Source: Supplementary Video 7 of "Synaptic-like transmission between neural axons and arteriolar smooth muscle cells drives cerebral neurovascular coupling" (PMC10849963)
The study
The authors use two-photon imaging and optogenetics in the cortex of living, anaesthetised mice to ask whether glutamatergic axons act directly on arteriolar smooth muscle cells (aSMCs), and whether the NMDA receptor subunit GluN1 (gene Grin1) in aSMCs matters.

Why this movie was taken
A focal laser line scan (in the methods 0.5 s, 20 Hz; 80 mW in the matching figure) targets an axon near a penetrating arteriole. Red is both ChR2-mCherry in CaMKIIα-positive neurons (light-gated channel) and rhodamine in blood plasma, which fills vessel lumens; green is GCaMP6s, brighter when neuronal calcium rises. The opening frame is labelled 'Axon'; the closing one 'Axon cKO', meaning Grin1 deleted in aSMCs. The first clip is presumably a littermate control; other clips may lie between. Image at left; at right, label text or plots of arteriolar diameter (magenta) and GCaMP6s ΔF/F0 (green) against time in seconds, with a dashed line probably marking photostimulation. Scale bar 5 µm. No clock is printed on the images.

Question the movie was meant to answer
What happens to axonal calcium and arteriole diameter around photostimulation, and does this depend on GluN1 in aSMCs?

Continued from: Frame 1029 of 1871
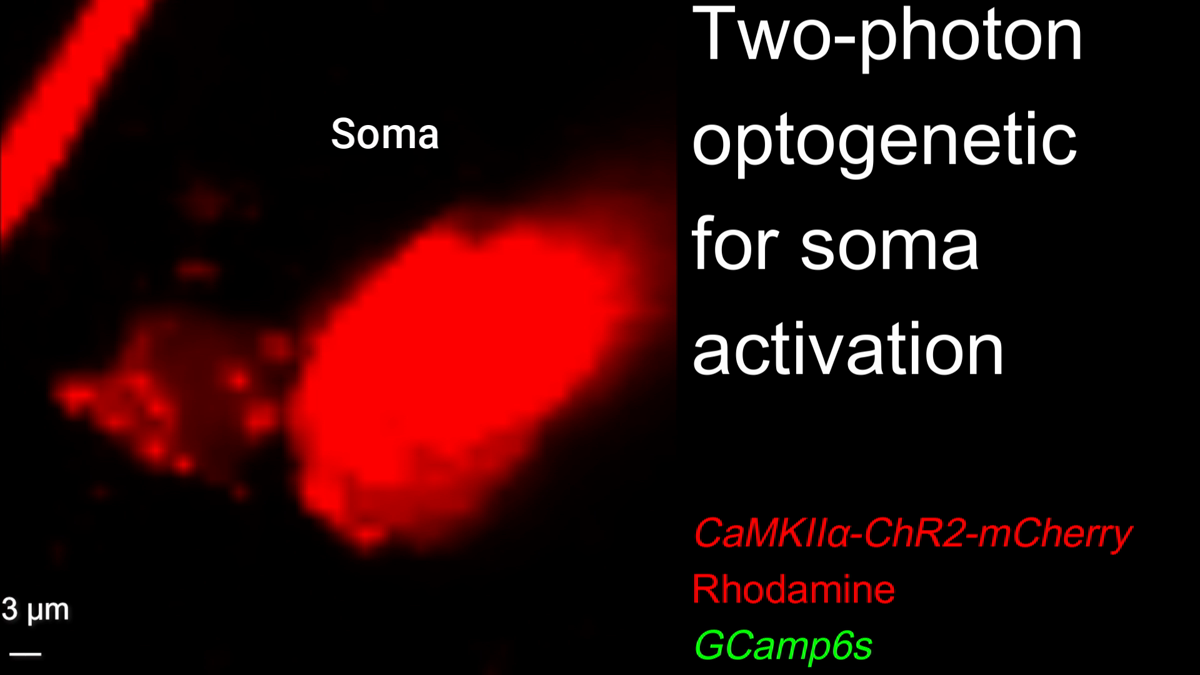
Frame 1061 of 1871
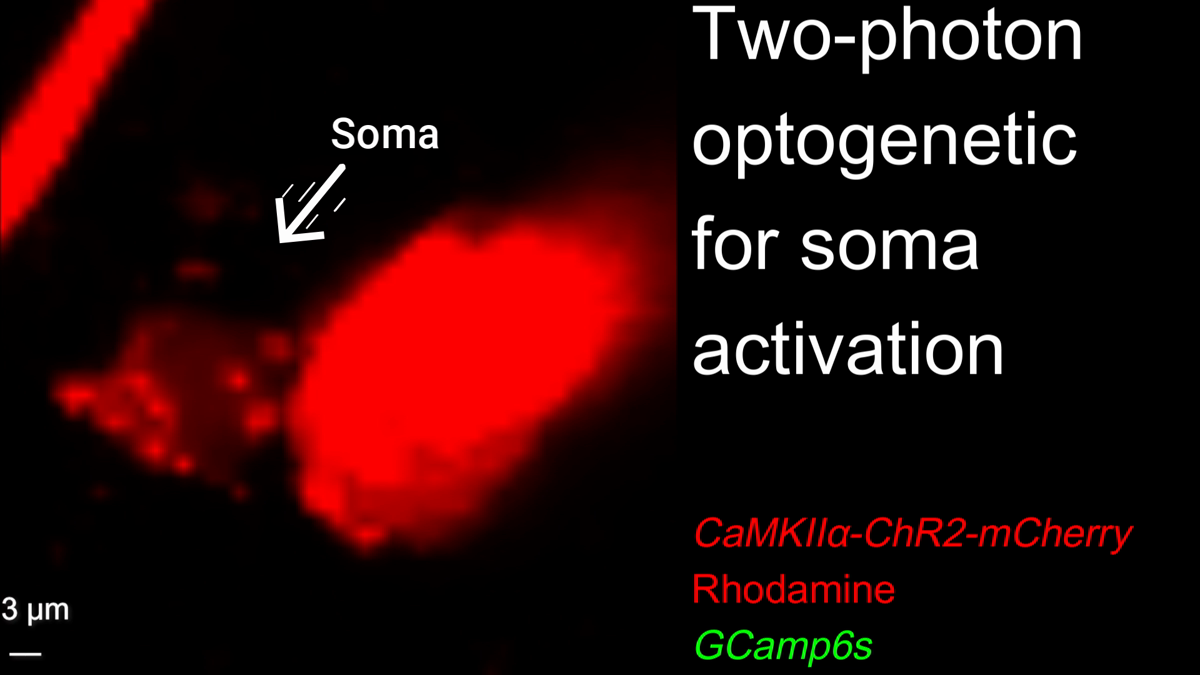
The neuron and vessel show no physiological change: puncta, plasma and lumen outline all stay fixed, so this is almost certainly still one held image and says nothing about resting calcium or tone. The added arrow points along a line through the labelled cell body, though it ends several micrometres short, so it identifies the soma as the intended ChR2 target without giving the exact scan position.

The anatomy does add a caution. The 1 µm or so between soma and plasma would have to hold endothelium, any smooth muscle and usually an astrocytic endfoot. That is tight for an arteriole, so the saturated rhodamine signal probably spreads over part of the wall and makes the lumen look too wide; a thin-walled venule is also possible from this view alone. The coming diameter trace is therefore more useful than this apparent edge. Neither GCaMP6s signal nor a trace is shown yet.

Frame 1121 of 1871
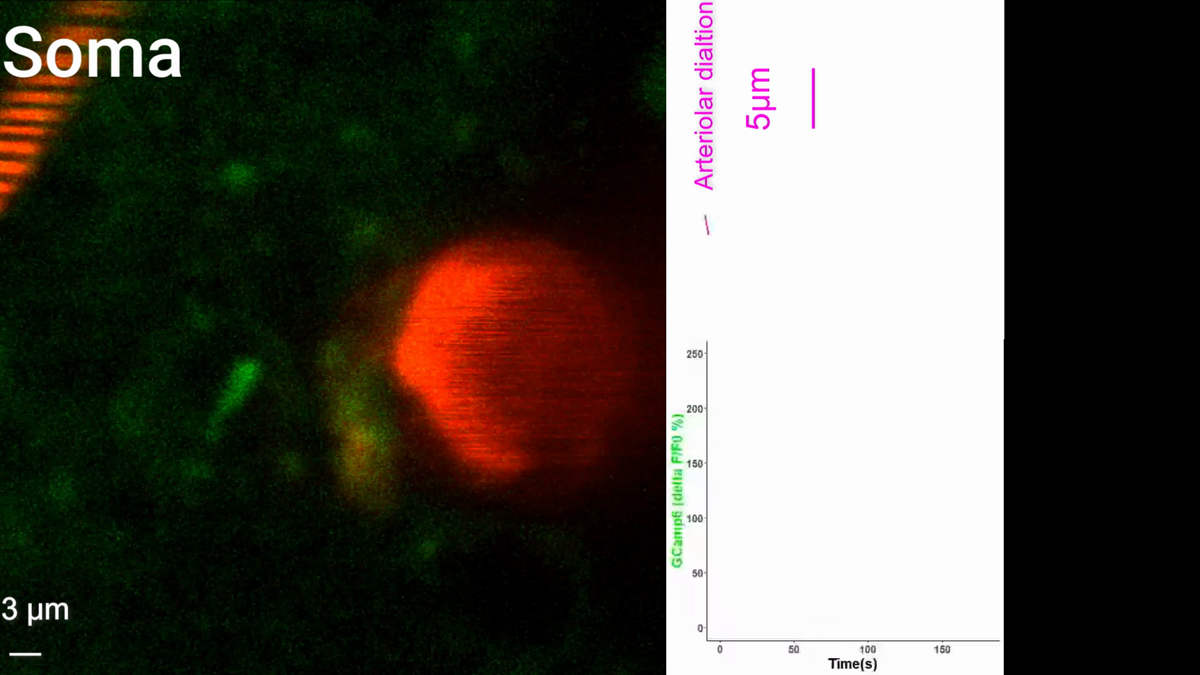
The vessel and neuron are now in the live recording and appear to be at baseline: the diameter trace is only a short first stroke and no calcium event is plotted. Blood is moving, because red cells excluding plasma dye leave regular dark bands across the capillary and finer streaks in the larger lumen.

The round lumen, about 20–22 µm across, fits a penetrating arteriole. Its near wall sits some 10 µm farther from the soma's earlier position, while the capillary has hardly moved. The 1 µm gap I gave was therefore probably exaggerated by saturation or a different optical section, which weakens the soma as a close-range heating control.

The targeted soma is not clearly recognisable. A GCaMP6s-bright segment about 8 µm long lies within its former outline, perhaps part of the cell or a passing process. A diffuse body beside the arteriole emits in both channels; it could be a cell carrying both proteins or an autofluorescent perivascular cell. Only a rise after the light would identify the responder.

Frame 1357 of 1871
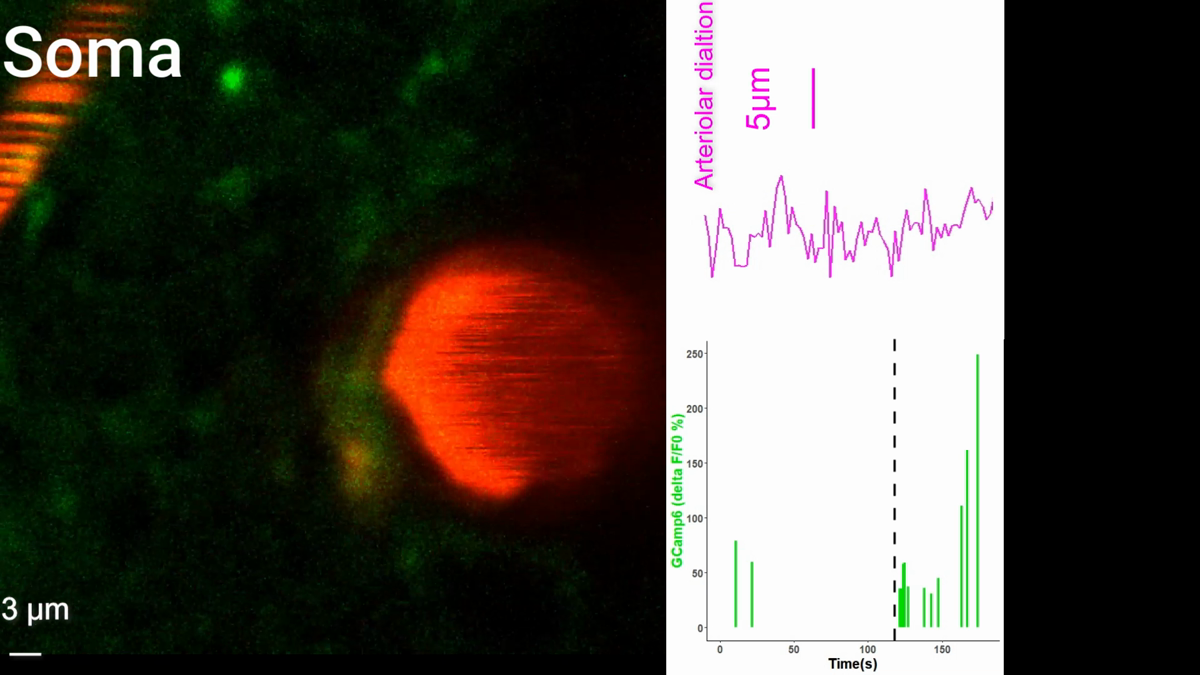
The neuron responds, and its cell body can now be seen doing so, but no dilation of the arteriole can be attributed to it. Only two calcium events precede the light at about 117 s. A cluster of 35–60% follows within 4–10 s, comparable to the axon's burst, and later events climb to about 250% near 174 s. Shortly before the present view, a rounded body about 10 µm across, within the soma's earlier outline, flares roughly fourfold in GCaMP6s with a taper toward the vessel and is gone again within a few seconds. This is probably that largest event, driven by ongoing firing or network input so long after the light.

Plotted diameter ends toward the upper part of its pre-stimulus range, with no sustained dilation in the 65 s or so after the light; the largest events have only about 10 s of follow-up. The lumen is about 1 µm wider after the light, but already in the first resumed frame, together with a shift of the field, so a changed section is likelier than relaxation.

The flaring soma lies roughly 19 µm from the lumen, somewhat closer than the stimulated dendritic fork. Somatic calcium therefore seems insufficient, probably because this cell's terminals lie elsewhere, although vessels differ.

The bright segment I considered part of the soma faded within about 35 s, well before the light. The body at the wall did brighten after it, but in both channels and together with the neuropil and capillary, which again fits a shifted section rather than calcium.

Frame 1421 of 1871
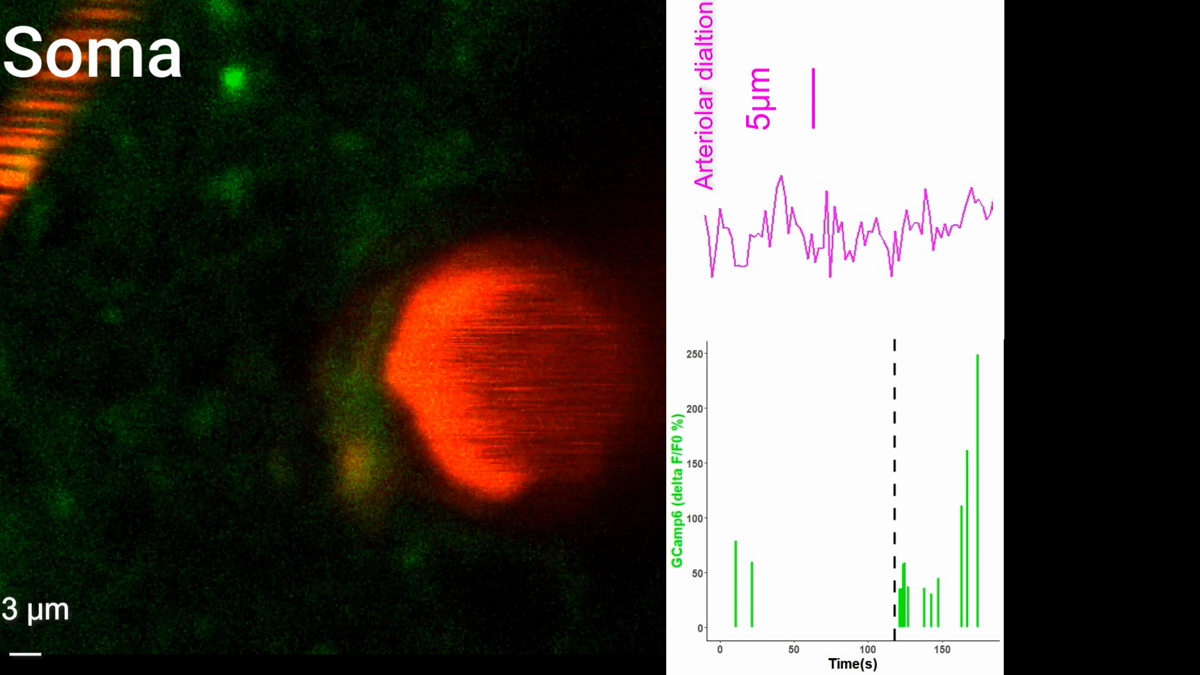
The arteriole keeps its tone to the end of the soma recording. Its lumen is still about 22–23 µm across, and neither trace gains a point. After one last small change, even the bands left by red cells in the capillary stay fixed, so this is almost certainly a held final image. It therefore adds no follow-up, and a delayed dilation after the roughly 250% calcium event remains untested.

In that last change, a thin GCaMP6s-positive process in the neuropil above the arteriole dims while a few small puncta elsewhere sharpen. Falling calcium could dim the process, but the mixed pattern fits a slight shift in focal plane as well. The brightest punctum, about 2–3 µm across and far from the soma, had been dark until the last few seconds of live imaging. It is probably a bouton or passing process that lit up, or one that moved into the section, and because the image then freezes its steadiness says nothing about how long it stays active. The soma itself is back at its dim resting level, so its large flare was brief.

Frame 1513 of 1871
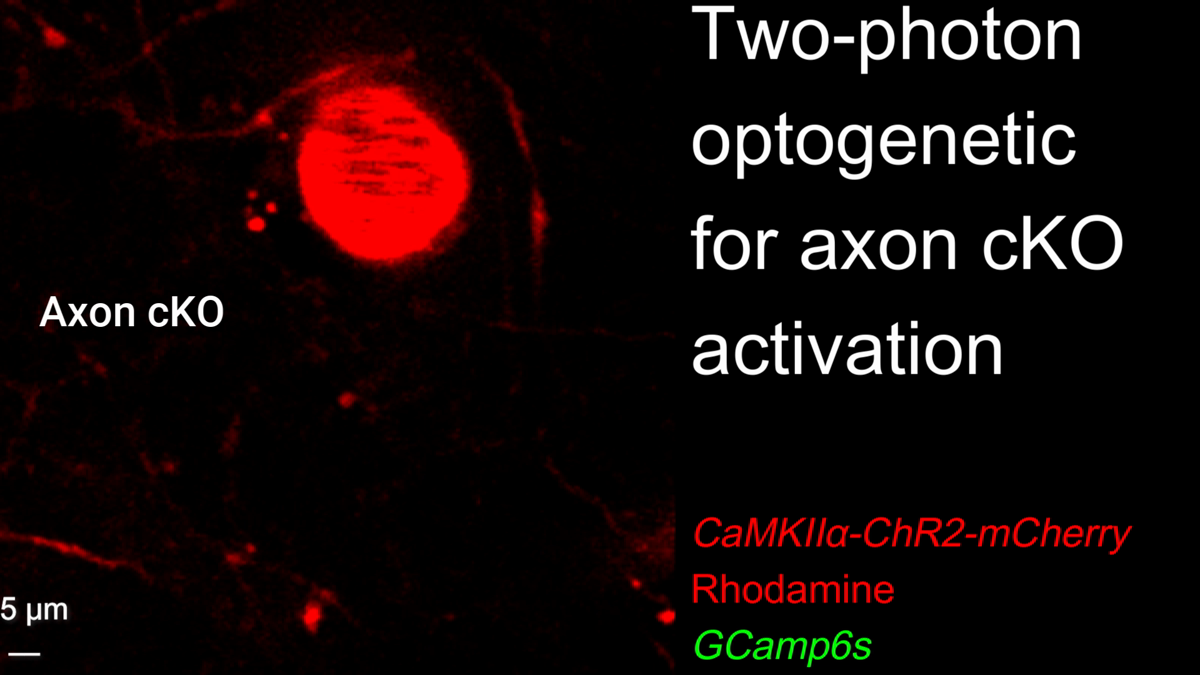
The experiment now returns to axonal stimulation, at an arteriole whose smooth muscle should lack GluN1; the soma recording ended unchanged, leaving its delayed response untested. The neurons should keep their own NMDA receptors, so this clip can separate axonal drive from the muscle's ability to sense it. If the axon's calcium rises normally but the vessel does not dilate, direct glutamate signalling to muscle gains support, and heating or nitric oxide and astrocytic routes independent of muscle GluN1 become less likely.

The anatomy suits the test: ChR2-mCherry processes, one with a varicosity-like swelling, curve toward the plasma-filled lumen and appear to pass within a few micrometres of it, so lack of nearby axons would not explain a failed dilation. Dark streaks in the lumen fit flowing red cells. At roughly 28 µm across, this lumen is wider than the previous two, so vessel size or resting tone could affect the comparison. The target is not yet marked, deletion cannot be seen, and no GCaMP6s response or diameter trace is shown.

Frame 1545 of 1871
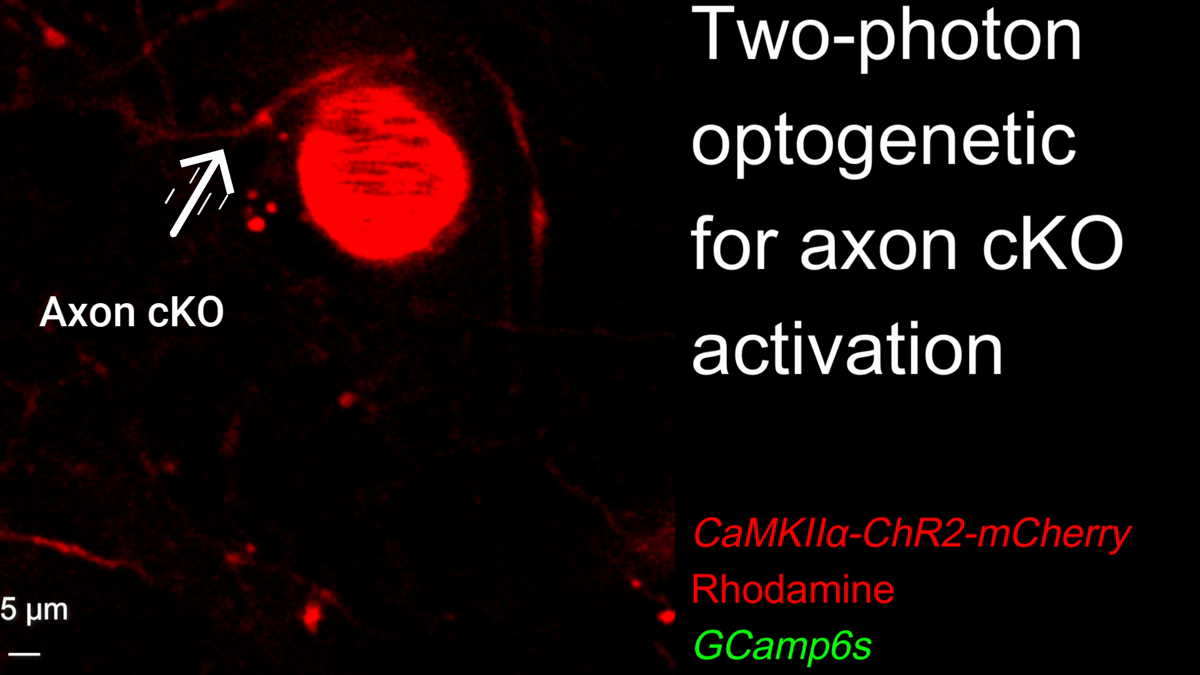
The arteriole and axons show no physiological change: the dark streaks left by flowing red cells stay fixed in the lumen, so this is almost certainly one held image and tells us nothing about vascular tone or resting calcium.

The added arrow identifies the intended ChR2 target as the ChR2-mCherry axon that curves toward the vessel. It points to a stretch roughly 10 µm from the plasma edge, just before a swelling about 6–7 µm away, and the same fibre then appears to arc to within 3–4 µm of the lumen. The swelling could be a varicosity or a branch point. This geometry resembles the first clip's, so a failed dilation would be hard to blame on distance alone, provided calcium rises along the axon toward the wall. If it stays local, glutamate might not be released close enough to the muscle.

The rounded bright spots beside the wall are not the target and may be autofluorescent granules. No GCaMP6s signal or trace is shown yet.

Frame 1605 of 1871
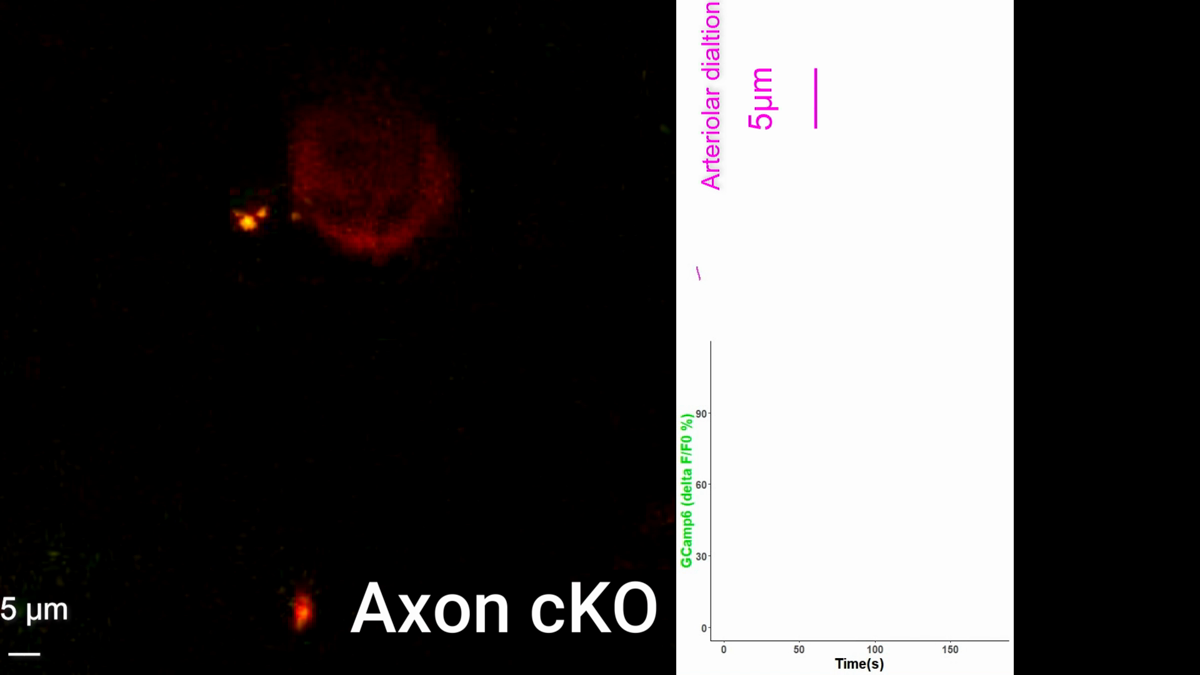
The knockout arteriole and its axons are now in the live recording, apparently at baseline: the diameter trace is only a short first stroke and no calcium event is plotted. The lumen is about 26 µm across, close to its earlier width, and the dimmer plasma probably reflects acquisition or display rather than lost flow. The plasma signal is stronger near parts of the wall than in the core, as expected if red cells travel centrally and exclude dye, leaving a plasma-rich layer at the edge.

The targeted axon shows neither GCaMP6s nor ChR2-mCherry above background. That is compatible with low resting calcium, but a dim display or a shifted section would look the same, so its response may have to be read from the trace.

The granules about 4 µm from the lumen emit in both channels, strengthening the case for autofluorescence, perhaps in a perivascular macrophage. Whether GluN1 loss alters resting tone cannot be told here.

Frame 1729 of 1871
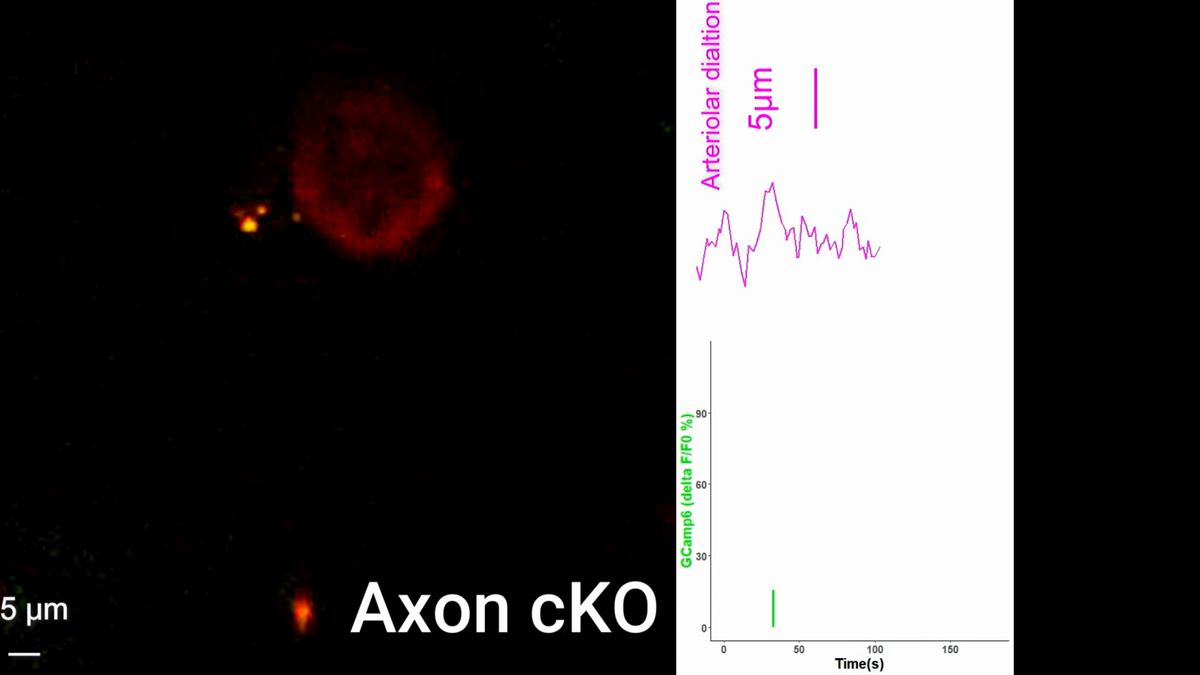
The knockout arteriole is still at pre-stimulation baseline, with its diameter fluctuating but no lasting dilation. The trace reaches about 103 s without a dashed line, which came at about 117 s in the dendrite and soma clips, so this interval does not yet test GluN1 dependence.

Diameter dips near 14 s, peaks near 33 s and settles back. This fits spontaneous vasomotion, rhythmic contraction and relaxation of the muscle, which would mean that it keeps dynamic tone without GluN1. However, the plotted swing of roughly 8 µm has no match in the lumen, which stays about 26 µm wide, so measurement noise or focus may contribute.

The axon's only plotted calcium event, about 15%, falls near that peak. The widening had already begun, so the event probably did not cause it, though the two traces may not be exactly aligned. The granules beside the wall stay bright throughout, further favouring autofluorescence. Any response to light must exceed these swings.

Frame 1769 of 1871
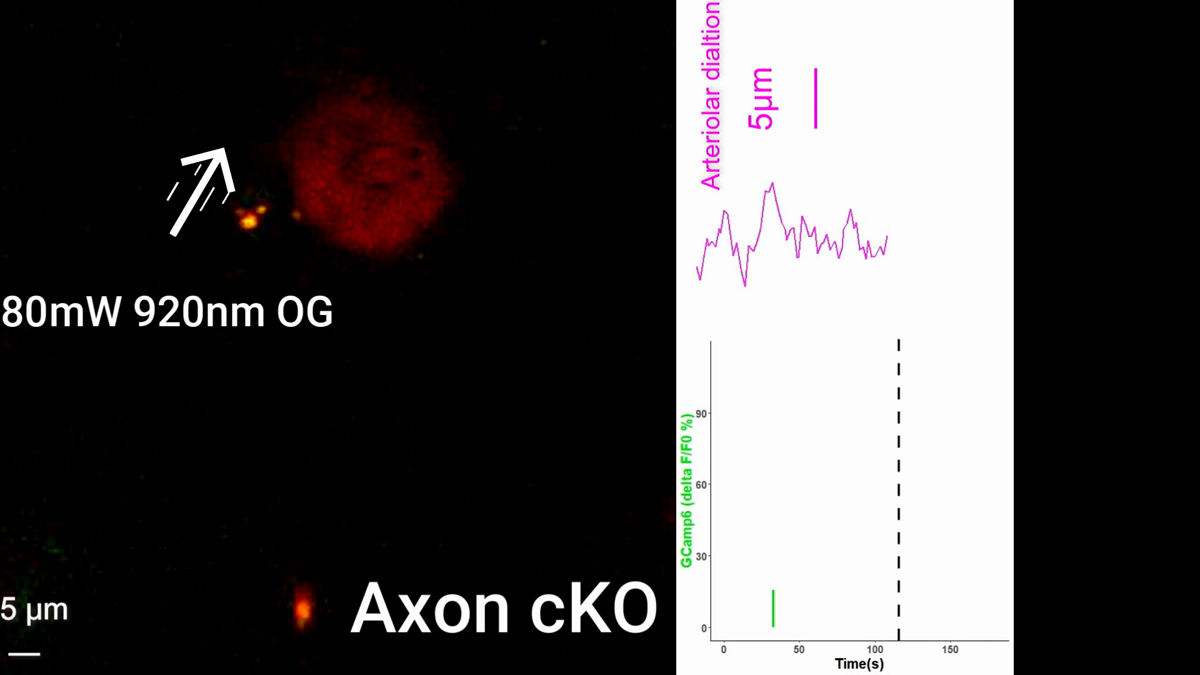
The axon beside the knockout arteriole is now marked for optogenetic drive, but its response has yet to appear. Two-photon light at 920 nm should open ChR2 and depolarise the fibre; because the deletion is in the muscle, release from the axon should be intact. The same light would also warm the tissue with or without muscle GluN1, so a vessel that stays at baseline would argue against heating as the cause of the first dilation.

The dashed line falls near 116 s, while the diameter trace stops near 108 s and no new calcium event is plotted. Diameter traces in all the clips begin before zero, and here the pause for the light comes about 7 s short of the line, so diameter and light are probably aligned only to within several seconds.

The lumen remains about 26 µm wide. Its plasma-rich rim has given way to a more even fill with small dark gaps, probably a changed red-cell distribution or focus rather than altered tone. The image then holds still, so the faint GCaMP6s flecks around the wall-side granules cannot be read as a response.

